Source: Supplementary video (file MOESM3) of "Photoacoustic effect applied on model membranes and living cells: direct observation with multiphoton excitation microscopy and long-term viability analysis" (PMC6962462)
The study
The authors test how carbon nanoparticles (cNP) irradiated with a pulsed infrared laser affect the membranes of liposomes and of Chinese hamster ovary (CHO-K1) cells.

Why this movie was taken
To watch living cells while they are irradiated. CHO cells in suspension were loaded with the green fluorescent dye calcein beforehand, washed, and placed on a confocal microscope (63x water-immersion objective). A femtosecond infrared laser at 1000 nm irradiated them for 120 s while they were recorded. Green is calcein fluorescence (collected at 515 nm). Single panel, 512 x 512 pixels, 32 frames; if these span the 120 s, they are about 4 s apart. There is no printed clock or scale bar. Samples with fresh cNP added and control samples without cNP were filmed the same way; the caption does not say which this file is. Nanoparticles are not labelled.

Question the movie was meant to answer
What, if anything, happens to the calcein fluorescence of the cells during infrared irradiation in this sample?

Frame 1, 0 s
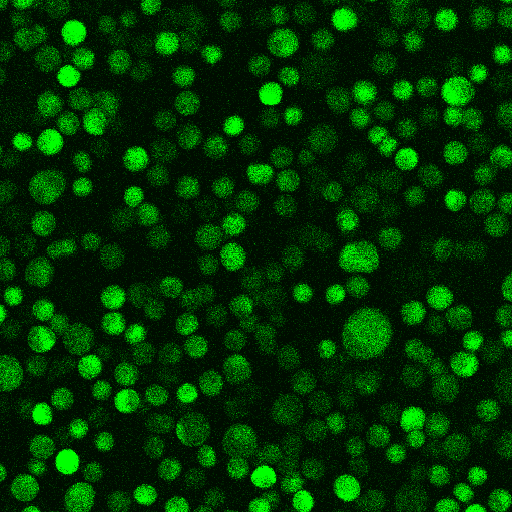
These are Chinese hamster ovary cells, normally adherent but rounded up here because suspension deprives them of the attachments against which their actin cortex would spread them. Each holds calcein, probably loaded as the membrane-permeant AM ester, which cytosolic esterases cleave into a charged dye that is relatively membrane-impermeant (PMC4589801). Retained calcein therefore reports membrane integrity, and loading also implies working esterases.

The experiment asks whether that barrier survives pulsed infrared light. Carbon nanoparticles, if present, would absorb the pulses, heat abruptly and launch pressure waves that could open pores in nearby bilayers. Calcein would then escape down its steep gradient, quickly if a cell ruptures, gradually if pores are small or reseal. Bleaching could also dim cells, so loss of signal alone will not prove leakage.

At the start, most cells appear intact: calcein fills their smooth, round profiles without leaving a dark nucleus, while the medium between them stays dark. A few cells have a bright side and a dim side. Brightness varies widely, probably reflecting unequal loading, esterase activity or earlier leakage, and cells lying out of the focal plane also look fainter. One exceptional cell is about 2.2 times the typical diameter, roughly ten times the volume if spherical, which probably means it is polyploid or fused rather than merely swollen. A neighbouring two-lobed profile could be a dividing cell or an adhering pair. Neither shows obvious dye escape.

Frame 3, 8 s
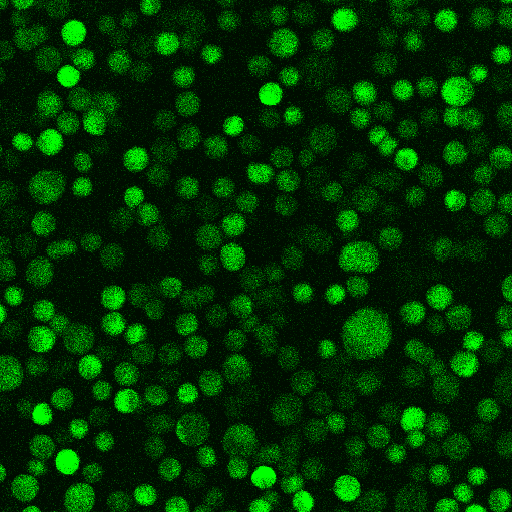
The cells are still holding their calcein after about 8 s of irradiation, so their plasma membranes remain effective barriers to the dye. Bright and faint cells keep their relative intensities, none drops out, and the medium between them stays dark. The population is about 5% dimmer than at the start, but the loss is shared by most cells to a similar degree. That fits early bleaching or a change in excitation better than leakage, which should differ from cell to cell.

Calcein is small enough to diffuse across a cell within about a second, so a cell torn wide open should lose most of its signal between one frame and the next. No cell here does. Slow loss through small or quickly resealing pores could still be too slight to see.

The cells also stay round, without visible swelling or blebbing, which argues against gross osmotic or cortical damage so far. The very large cell and the two-lobed one are unchanged, though 8 s is too short to tell whether the latter is dividing. This early stability fits either a control or a nanoparticle sample whose effects have not yet appeared.

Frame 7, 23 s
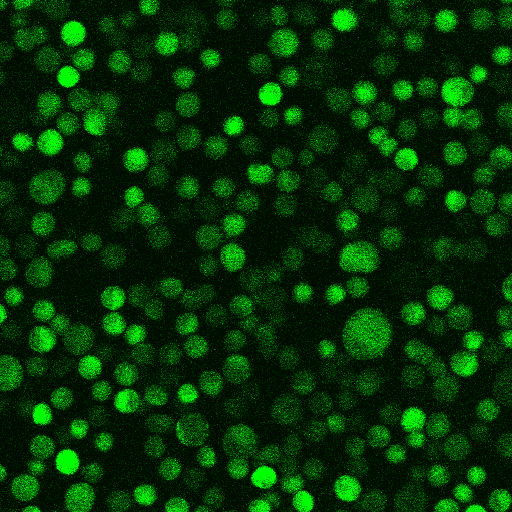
The cells have kept nearly all their calcein through about 23 s of irradiation, so their membranes still work as barriers to the dye. The same bright and faint cells persist in nearly the same places, none empties between successive frames, and the medium stays dark. The population has not dimmed steadily: it partly recovers at about 15 s, then ends a few percent below its level at 8 s and roughly 7–10% below the start. Escaped dye would not return, so part of this variation must come from excitation or detection, probably on top of slow bleaching.

The longer window tightens the limit on leakage: pores that stayed open and emptied a cell within several seconds should have shown by now, whereas brief, resealing or very small pores remain possible. The brightest cells are saturated, so a modest loss from them could be hidden.

The cells also remain round, without blebs or swelling, so there is still no sign of osmotic or cortical failure. The two-lobed profile has not visibly narrowed at its waist; cytokinesis takes minutes, so this does not settle whether it is dividing.

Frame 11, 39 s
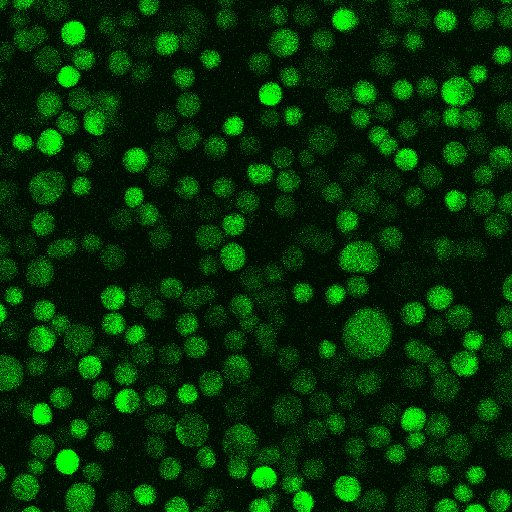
The cells keep most of their calcein through about 39 s, so irradiation has still not visibly breached their plasma membranes. None empties or swells, and the medium stays dark. The population has dimmed by a further 4% or so since 23 s, to about 10–14% below the start. Faint and moderately bright cells lose nearly the same fraction, which suggests slow bleaching or a drop in excitation; very slow leakage common to all cells would look similar and cannot be excluded. Small shifts of individual cells on top of this trend probably reflect loosely settled cells moving through the focal plane.

The unevenly filled cells, including one in the lower part of the field with a bright side and a dimmer side, keep the same pattern from frame to frame. Freely diffusing dye would even out within seconds, so this pattern probably reflects internal structure, such as a nucleus or vacuole that holds a different amount of dye, or a second cell overlapping in depth. It is not a spreading leak, because the dim region does not grow. The slight, shared dimming remains compatible with either a control or a nanoparticle sample.

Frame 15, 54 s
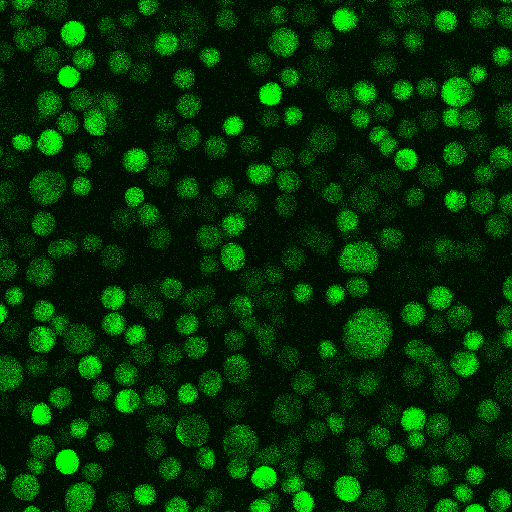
The cells still retain their calcein at about 54 s, so nearly half the planned irradiation has passed without a visible membrane breach. The population signal is essentially the same as at 39 s, about half the cells being slightly brighter and half slightly dimmer, so the earlier shared decline has paused. The brightly loaded cells keep their rank and round outlines, none empties between frames, and the medium stays dark.

One moderately faint cell near the middle of the field is an exception. It has lost about a quarter of its brightness since the start, part of that in this interval while its neighbours held, and its profile has become wider and softer. Drifting out of the focal plane is the likeliest cause, because the signal summed over its profile falls little more than the population's. Swelling would also dilute the dye over a larger profile, so it cannot be excluded for this cell.

The two-lobed profile keeps its outline, with no advancing cleavage furrow, which mildly favours an adhering pair or an irregular cell. The unchanged round shapes of nearly all cells suggest that they are also still controlling their volume, since a sustained ion leak would tend to swell them. Such stability still cannot tell a control from a nanoparticle sample with rare or rapidly resealing pores.

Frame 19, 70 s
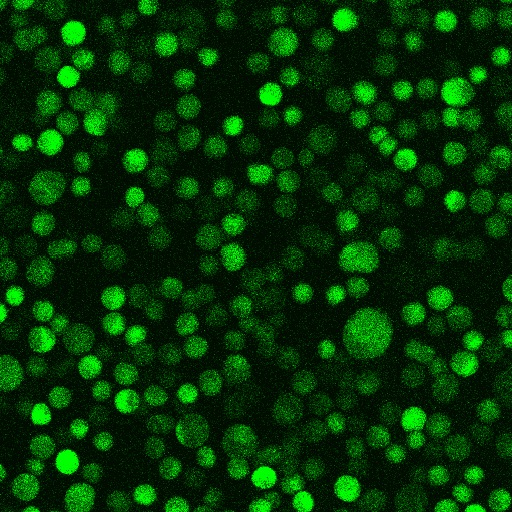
The cells' plasma membranes still hold calcein at about 70 s, past the midpoint of the planned irradiation. The main change is that almost the whole population brightens by about 9% over these 16 s, almost equally across the field and in faint and brighter cells. Cells cannot regain leaked or bleached dye in concert, so this is most simply a rise in excitation or detection. It also shows that at least part of the earlier dimming need not have been lost dye. No cell empties, and the bright and dim sides of unevenly filled cells persist.

A small cell near the left edge departs from the rest: its signal rises by roughly 60% in the same interval. Its profile also widens, and it shifts slightly sideways, so most likely it is settling or drifting until more of its loaded cytoplasm lies in the focal plane. Continued esterase cleavage of residual dye is possible, but it would have to be peculiar to this cell. Swelling that relieved calcein self-quenching could also brighten and widen it, but would not by itself explain the movement.

A single brightening cell does not indicate membrane damage, and the population still cannot be assigned to control or nanoparticle treatment.

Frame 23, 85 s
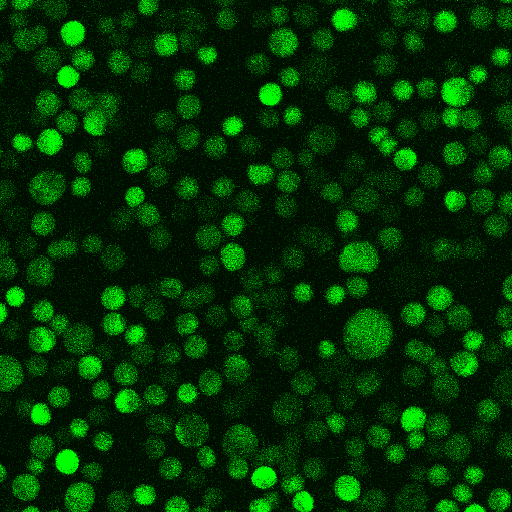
The cells' plasma membranes still hold calcein at about 85 s, with roughly two-thirds of the planned irradiation delivered. No cell empties, the bright cells keep their rank and round outlines, and the medium stays dark. The population slips by about 5% from 70 s, again by nearly the same fraction in almost every cell, so this looks like slow bleaching or declining excitation rather than a delayed wave of leakage from damaged cells.

The small cell near the left edge holds its higher signal while the rest of the population dims, and its profile is slightly wider than at 70 s. That fits a cell still moving into the focal plane better than one with a damaged membrane.

Two faint neighbouring cells left of centre keep the same touching arrangement and brightness; their dim signal makes the gap between them hard to see in any one frame, but nothing indicates that they have fused. The large two-lobed profile still shows no progressive pinching. A control remains as plausible as a nanoparticle sample with rare or resealing pores.

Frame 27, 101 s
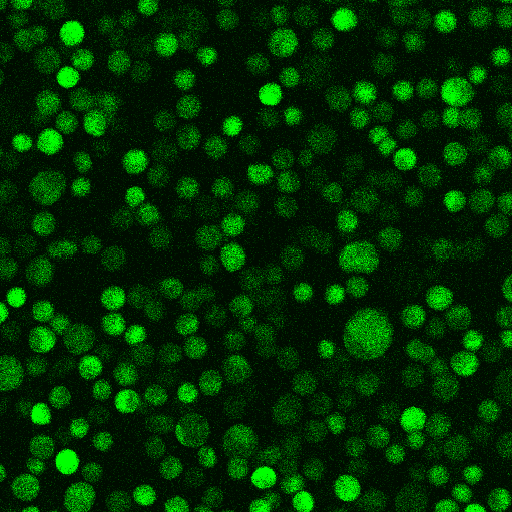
The cells' plasma membranes still hold calcein at about 101 s, with more than four-fifths of the planned irradiation delivered. No cell empties over these 16 s, the bright cells keep their rank and round outlines, and the medium stays dark. Most cells dim slightly, by about 2%, so loss of signal has slowed since 85 s. An increasingly damaged population would be expected to lose dye faster as exposure accumulates. The very large cell, a big target with much membrane exposed, also keeps its size and signal, so it shows neither swelling nor detectable leakage.

The small cell near the left edge stays bright and continues to shift slightly sideways, which supports loose settling as the reason for its earlier change. The two faint neighbours left of centre are unchanged, remaining a touching pair of similar brightness.

The two-lobed profile keeps its shallow indentation without progressive narrowing. This late stability makes cumulative, widespread permeabilization unlikely here, but does not identify the sample as a control.

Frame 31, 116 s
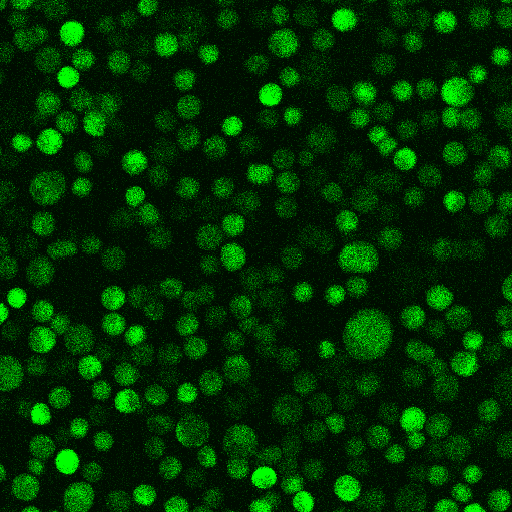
The cells' plasma membranes still hold most of their calcein at about 116 s, close to the end of the planned 120 s. No cell empties or clearly swells, the bright cells keep their rank, and the medium stays dark. The typical cell is now about 12–16% dimmer than at the start, and the loss is similar across the population, as slow bleaching or falling excitation would produce. The answer for this sample is therefore slight, shared dimming without visible membrane breach.

The study's companion recording shows what substantial loss looks like: over a similar number of frames its cells stay round but lose more than half their signal on average, some nearly all of it and neighbours very little. Its medium also stays dark, because dye released gradually is diluted. A dark background is thus weak evidence against slow leakage; the retained signal of individual cells is the stronger evidence here.

The two-lobed profile keeps the same outline, with no deepening cleavage furrow. A few loose cells have shifted slightly on their own, as settling cells would.

The contrast with the companion fits an unexposed control most simply, but neither file states its treatment, and nanoparticles too sparse or too far from membranes could look the same. Pores passing only ions, brief leaks hidden in saturated cells and delayed death also lie beyond what calcein retention over two minutes can exclude.

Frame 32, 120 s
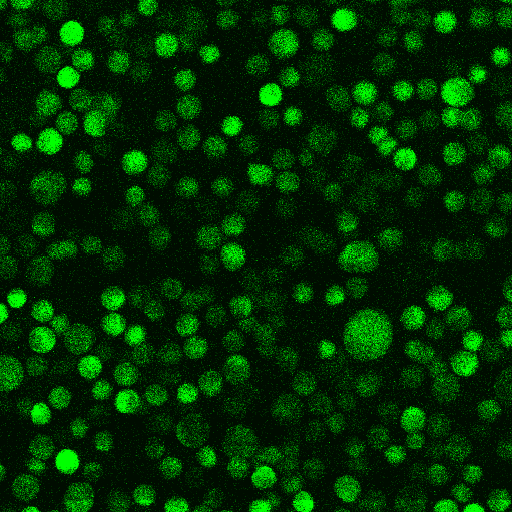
The cells finish the recording with their plasma membranes still holding calcein. Even the very large cell keeps its size and signal, none empties or blebs, and no halo of dye appears in the medium.

Some cells look 35–40% dimmer than at 116 s, but they lie in bands running straight across the field, while cells between the bands are about 10% brighter. The bands even cut across single cells, which leakage could not do. This last frame is also grainier than the others, so its scan was probably incomplete or averaged over fewer passes when recording stopped; the companion recording likewise ends on a grainy frame, with blank strips. The frame therefore cannot be used to measure dye loss.

One dim band crosses the lower part of the two-lobed profile and gives it an apparent notch, so this is no sign of cleavage; its shape has otherwise stayed the same throughout.

For this sample, two minutes of irradiation therefore caused no visible wave of dye loss. That is most simply a control result, but sparse nanoparticles, ion-sized pores and later death remain untested.

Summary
Rounded CHO cells in suspension hold calcein behind their plasma membranes. If the dye was loaded as its AM ester, which is likely, their esterases made the charged product that stays trapped. Absorbing nanoparticles could turn infrared pulses into heat and pressure waves that open membrane pores. Calcein would then escape, within seconds from a large tear or gradually through small pores.

No such breach became visible. From 0 to 116 s, cells kept their round outlines and relative brightness. The typical cell dimmed by about 10–14% by 39 s, held to 54 s, brightened by about 9% with the whole population by 70 s, then slowly fell to 12–16% below its start. Because nearly all cells changed together, excitation changes and slow bleaching explain this better than leakage. Local exceptions were a small cell near the left edge, which brightened strongly between about 54 and 85 s while widening and shifting, and a cell near the middle of the field that dimmed by about a quarter as its profile spread. Both probably moved relative to the focal plane. At 120 s, bands of dimming across the field came from an irregular final scan. The very large cell kept its size and nearly all its signal.

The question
The cells showed only a slight, shared fall in calcein fluorescence during irradiation, and none clearly emptied or burst. The 0, 39, 70 and 116 s frames show this best, because the same cells persist and the partial recovery at 70 s shows that not all of the dimming was lost dye. The 120 s frame is not a usable endpoint for small losses.

The study's companion recording makes this retention more convincing: its cells lose more than half their signal on average over the same number of frames, with large differences between neighbours, yet stay round in a dark medium. A loss of that size would have been obvious here. The movie answers clearly for large or widespread leakage and only partly for subtle leakage, since saturation, bleaching and focus drift could hide small changes. It does not show whether nanoparticles were present. The contrast makes a control the simplest reading, but the companion's treatment and settings are also unstated, and ineffective or sparse particles could look the same.

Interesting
1. The two recordings differ in how cells lose signal: nearly uniformly and slightly here, strongly and unequally in the companion. Unequal loss would fit chance encounters between membranes and nanoparticles, whereas ordinary bleaching should affect cells in one plane similarly. I am confident of the difference and unsure of its cause, since starting brightness also differed; filming labelled particles with propidium iodide at matched laser power would test it.

2. The very large cell, about 2.2 times the typical diameter and so roughly ten times the volume if spherical, retains calcein as well as its neighbours. Such a volume is hard to reach by swelling alone, so a polyploid or fused cell is more likely. I am confident of its size and stability; DNA and membrane staining would count its nuclei and measure its DNA content, and osmotic challenge would test for swelling.

3. Some cells keep a dimmer region throughout. Because free dye should even out within seconds, a nucleus, vacuole or overlapping cell is likely. I am confident the pattern is real, since it is the same early and late; z-stacks with nuclear and organelle dyes would identify the structure, and photobleaching part of a cell would test whether its dye mixes freely.

